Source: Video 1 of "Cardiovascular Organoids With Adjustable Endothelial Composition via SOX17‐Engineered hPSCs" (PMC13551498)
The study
The authors grow 3D cardiac organoids from human H9 pluripotent stem cells, generally a 2:1 mix of unedited H9 cells and H9 cells carrying a doxycycline-inducible SOX17 construct. They examine the cell types in them and test how they respond to doxorubicin, cryoinjury with or without captopril, and isoproterenol.

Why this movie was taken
It is the representative calcium recording of a healthy, untreated organoid, the reference for the drug-treated ones. The organoid was loaded with Fluo-4 AM (green, brighter when intracellular calcium rises) for 40–60 min, washed, and filmed live in the FITC channel of a microscope within 30 min after staining. There is one panel, with no label, clock or scale bar; frame interval and scale are not given. The numbering comes from the file caption; a companion movie of a doxorubicin-treated organoid was taken the same way, so the untreated condition is likely but not confirmed by the frames.

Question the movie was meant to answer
Does the calcium signal in an untreated organoid change over time, and if so how, where and with what regularity?

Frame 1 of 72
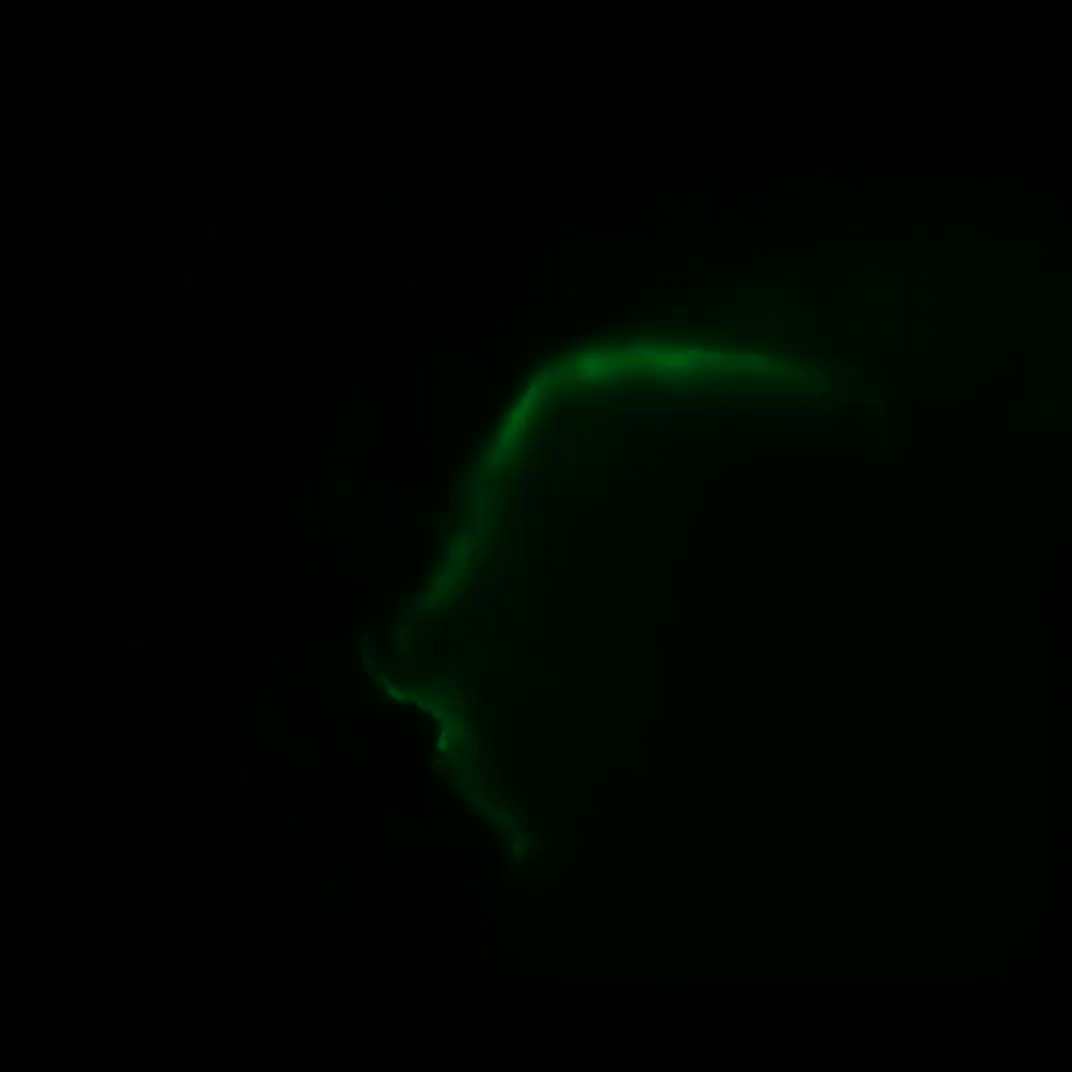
This is a cardiac organoid, a ball of human heart-lineage tissue in which beating cardiomyocytes probably share space with endothelial and other supporting cells. In the usual recipe about a third of the starting cells carry inducible SOX17, a factor that drives pluripotent cells toward endothelial progenitors [PMC11096437]. In stem-cell-derived cardiomyocytes, spontaneous calcium transients need entry through L-type channels and release through ryanodine receptors, and SERCA refills the sarcoplasmic reticulum [PMC3069979]; the sodium-calcium exchanger generally extrudes the rest. Gap junctions let one pacemaking region recruit its neighbours, so a well-coupled organoid should flash as a unit at regular intervals. The recording tests whether this one does.

At this moment the outer tissue reports calcium at a modest level: Fluo-4 traces a curved, folded rim, with two slightly brighter patches along the broad arc and a thin, sharp edge at the indentation. The interior is nearly dark, which probably reflects poor dye penetration or a fluid-filled or less viable core, and does not show that inner cells lack calcium activity. The brighter patches could be cells with higher calcium, or simply thicker, better-loaded tissue. The low signal would fit rest between beats, but Fluo-4 is not ratiometric, so one frame cannot separate resting calcium from a weak or decaying transient.

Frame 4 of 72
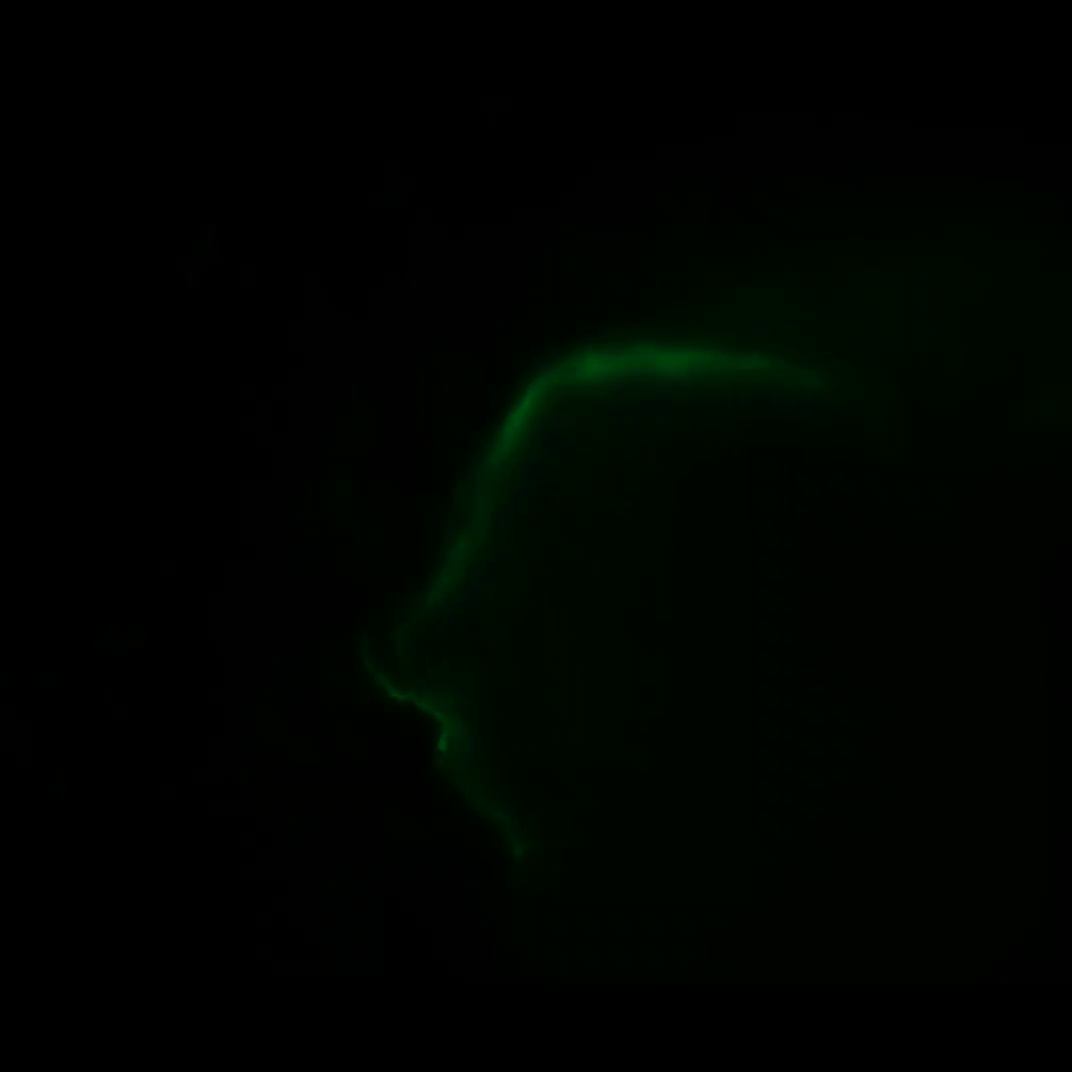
The rim cells appear to be clearing calcium from their cytosol. Fluo-4 signal loses about a quarter by frame 4 along the broad arc, down the flank and in the tissue below the indentation, with no front travelling from one part to another. A decline shared across the rim is what coupled cardiomyocytes would give late in a beat, as SERCA refills the sarcoplasmic reticulum and the exchanger extrudes the rest. Frame 1 was therefore probably partway down a transient, and its signal is less likely to have been the resting level I favoured.

The two brighter patches fade in place and keep their contrast with their neighbours, so they look more like thicker or better-loaded tissue than separately firing cells. The sharp edge at the indentation dims by about as much as the arc, so it shows no sign yet of behaving differently. Bleaching could also cause a steady fall; only a renewed rise would argue against it.

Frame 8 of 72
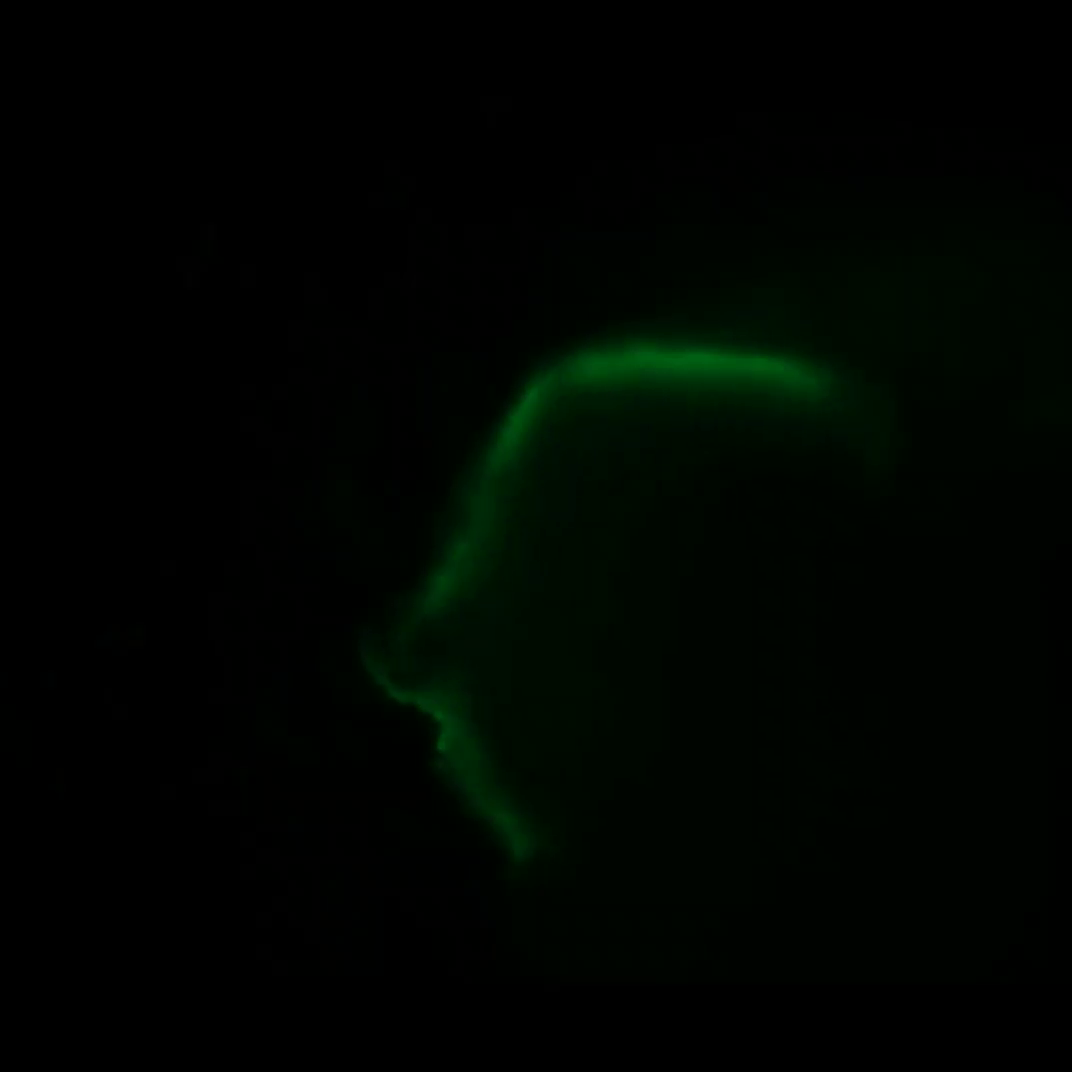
The organoid has begun a new calcium transient. Fluo-4 signal reaches its low point around frames 5 and 6, then climbs through frames 7 and 8 along the arc, the flank and the tissue below the indentation, doubling in the middle of the arc. This renewed rise rules out bleaching as the main cause of the earlier fall. Every region is already brighter at frame 7, as expected if gap junctions couple the cells, but not equally so. The far end of the arc and the lower tip of the tissue below the indentation gain most, while the shoulder between arc and flank gains only about a quarter. The two ends may therefore be activated first, although a larger transient would also look ahead at this stage. The upstroke is still in progress after two frames.

The far end, dim at rest, gains strongly, and the two patches merge into a more even band. Thickness or loading may explain their resting brightness, but not where the transient is largest. The sharp indentation edge brightens by about a third while the arc doubles, so it probably holds fewer active cardiomyocytes, or some of its gain is light from the tissue behind it.

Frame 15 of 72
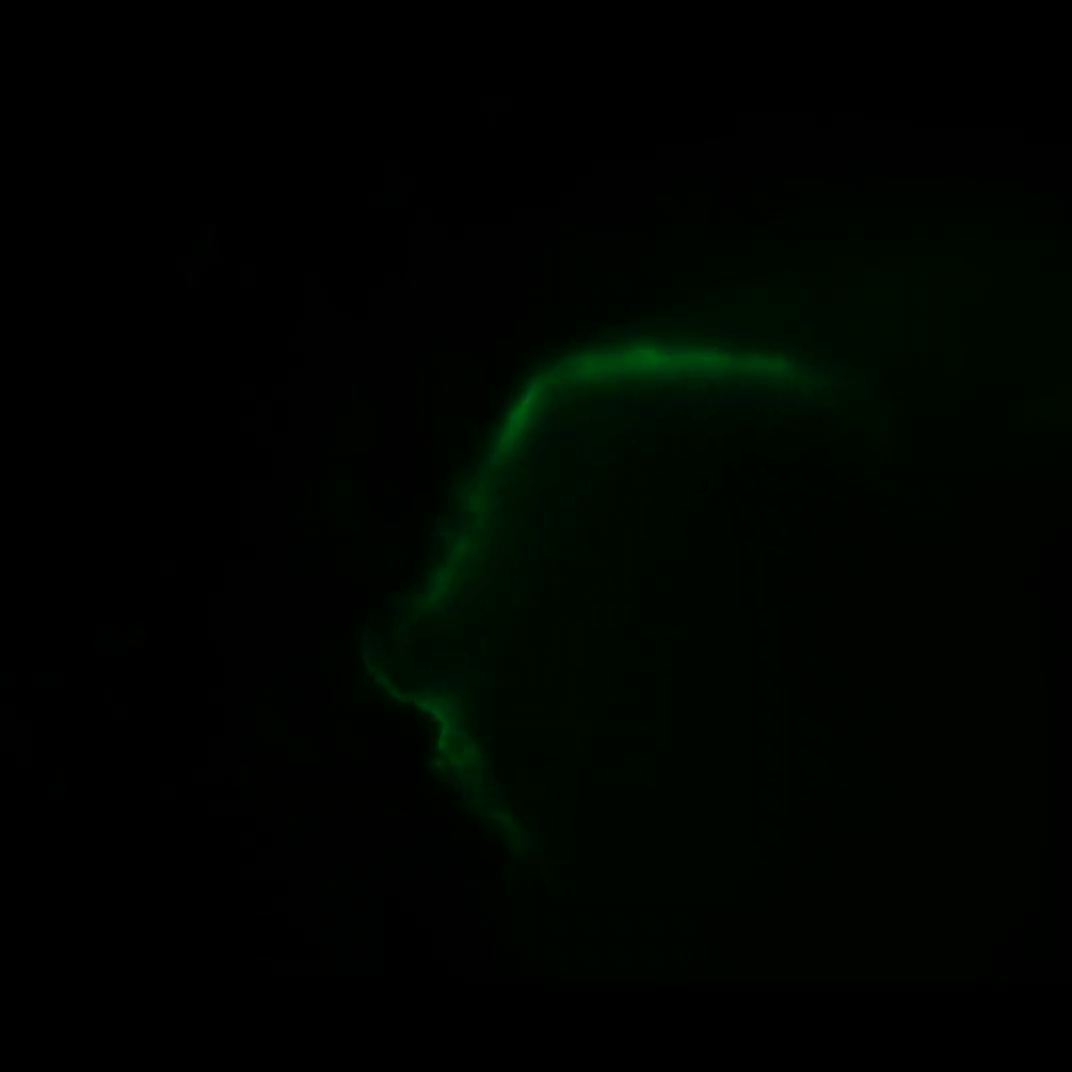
The organoid tops out its calcium transient and then enters recovery. Fluo-4 in the arc, flank and tissue below the indentation peaks around frames 9 to 10, is already slipping at frame 11 and falls steadily through frame 15. The rise lasted about four frames from the trough, and the decay is at least five frames and unfinished. That asymmetry fits quick release from the sarcoplasmic reticulum followed by slower clearance by SERCA and the exchanger.

The regions share the beat but are slightly staggered. The far end and the lower tip below the indentation peak near frame 9 and have lost about half their signal by frame 15; the shoulder peaks nearer frame 10 and has lost only a quarter. Measured as a fraction of each region's own rise, the ends also reach halfway nearly a frame before the shoulder. This could be conduction from the ends, or different release and clearance kinetics. The rim's outline hardly shifts, so the change mostly reports calcium and not tissue moving through focus; any contraction here is small. One complete peak cannot yet establish regularity.

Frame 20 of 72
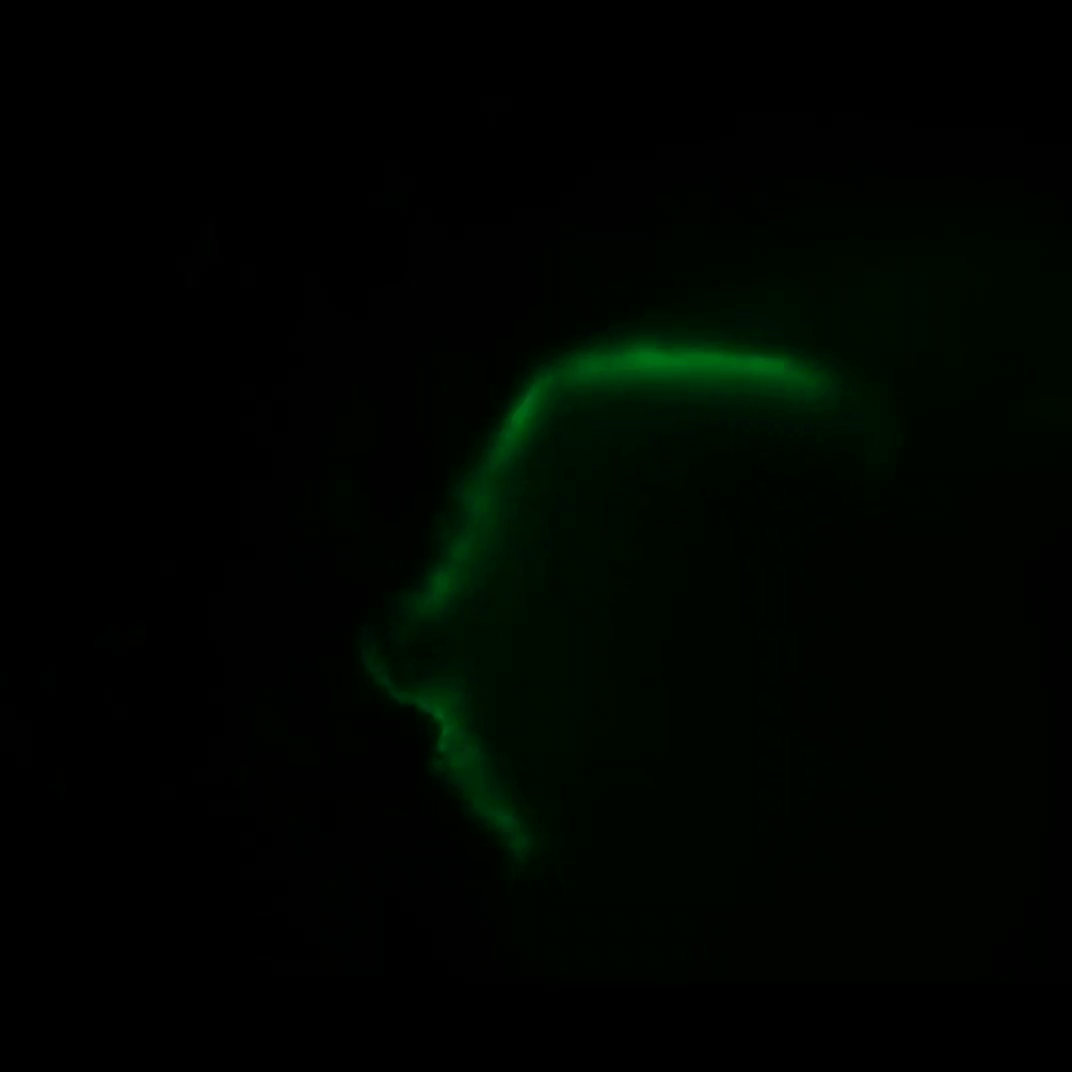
The organoid finishes clearing one calcium load and fires again, its second complete trough and upstroke in the recording. Fluo-4 keeps falling to a low around frames 17 to 18, then rises in the arc, the flank and the tissue below the indentation by frame 19, and further by frame 20. The lows are about 12 frames apart (5 to 6, then 17 to 18), a first hint of a repeating rhythm, though one interval cannot show regularity. The trough lasts only a frame or two, so clearance runs almost directly into the next release with little flat rest. That would fit spontaneous pacemaking, common in stem-cell-derived cardiomyocytes, but the trigger is not visible.

The same order returns: by frame 19 the far end and the lower tip below the indentation are well into their rise, while the shoulder has barely a quarter of its own. Two beats with the same sequence make a fixed activation path, or fixed regional differences in release speed, more likely than chance. Faint signal appears beyond the far end along the curve, so responsive tissue probably continues there, poorly loaded or out of focus. If the rhythm holds, the peak should come near frames 21 to 22.

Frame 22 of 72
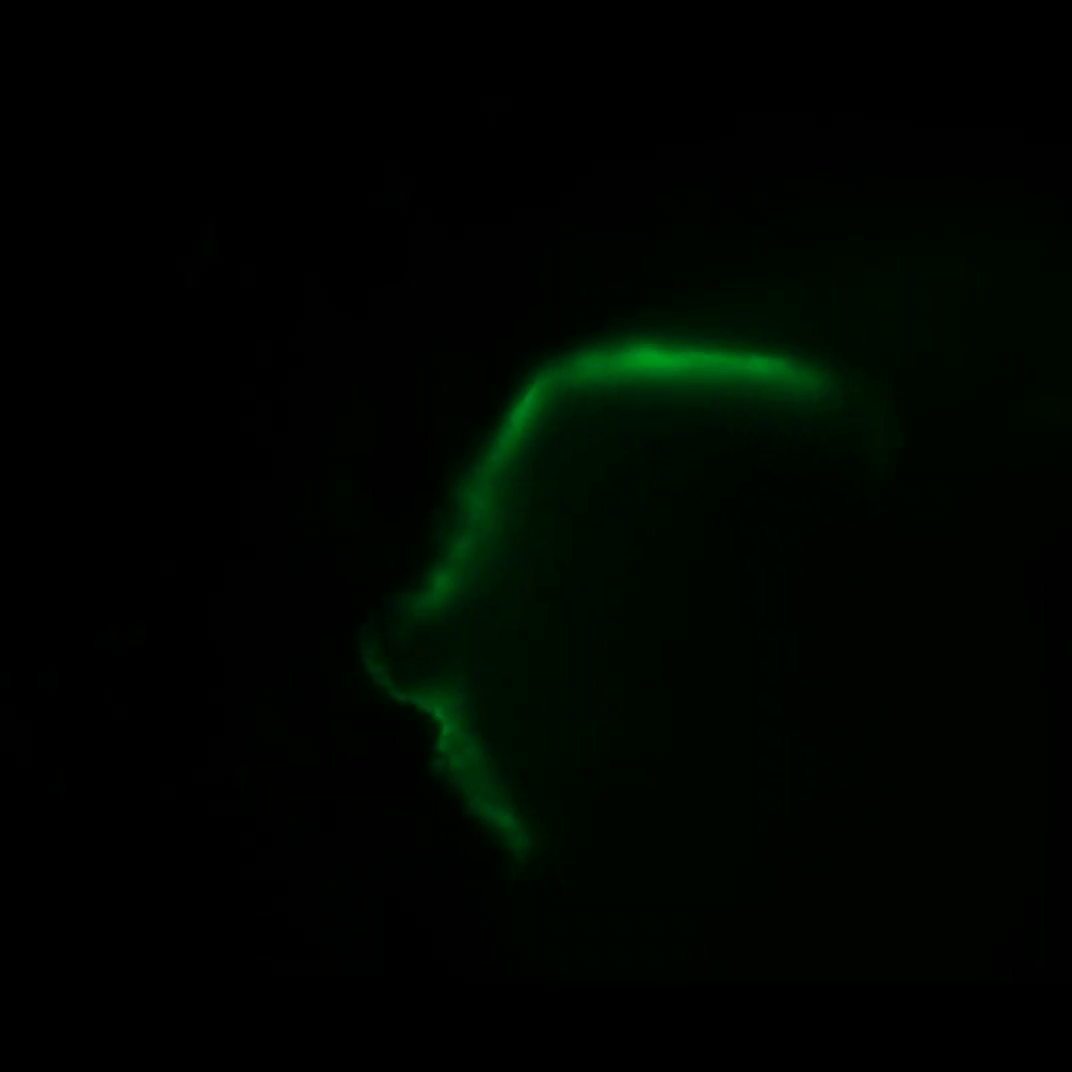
The organoid is at or close to the top of its second complete calcium transient. Fluo-4 signal rises further through frame 21 and into frame 22 in the arc and flank, and more weakly in the tissue below the indentation. Across the arc the last step is smaller than the one before, as expected when release from the sarcoplasmic reticulum winds down and SERCA and the exchanger begin to match it. The timing fits the predicted peak, but only a fall in the next frames can confirm it.

The arc does not finish evenly. The far end has already levelled off between frames 21 and 22 and the outermost tip gains nothing, while the middle patch, the shoulder and the flank are still rising. Regions that led the upstroke are therefore also the first to top out, which fits a beat reaching them earlier; faster release and clearance there would look the same. The peak is about 15% higher than the first, so release is not running down.

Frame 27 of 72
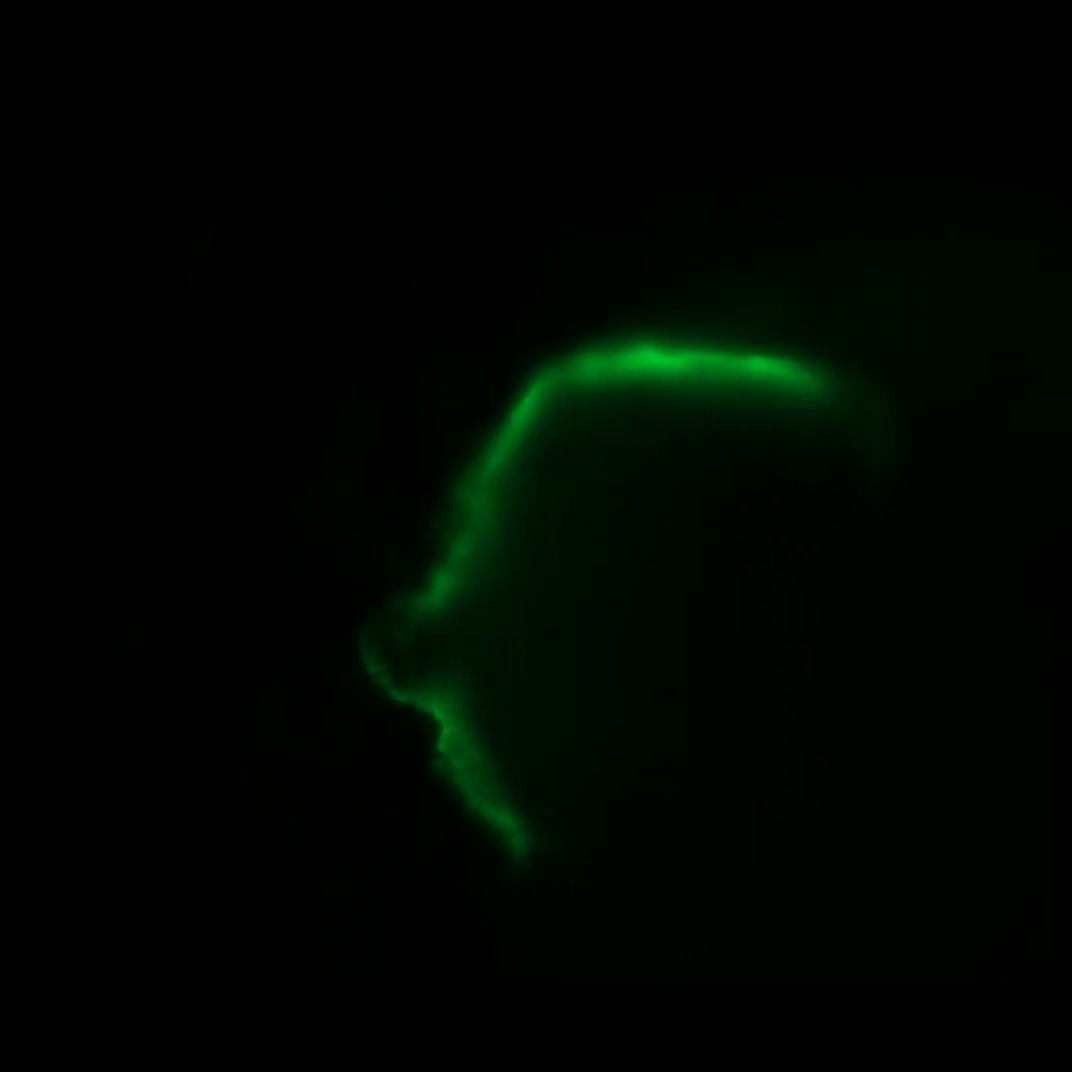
The organoid fires again before it has recovered. Fluo-4 in the arc and, more faintly, the tissue below the indentation slips from frame 22 to a shallow low around frames 24 to 25, then climbs by frame 27 to the highest level so far; the upper flank hardly dips at all. Frame 22 was therefore at or near the peak, but the 12-frame rhythm I suggested does not hold: this low follows the last by only about seven frames.

The new release begins after the arc has cleared only about a sixth of the previous rise, so the two transients largely fuse and calcium stacks up. An early beat from a variable or competing pacemaker could do this, as could spontaneous sarcoplasmic reticulum release; uneven frame timing could also exaggerate the irregularity. All visible regions turn upward within about a frame, so whatever triggers the beat probably spreads through coupled tissue. The far end, quick to fade, shows the clearest dip and again recovers early.

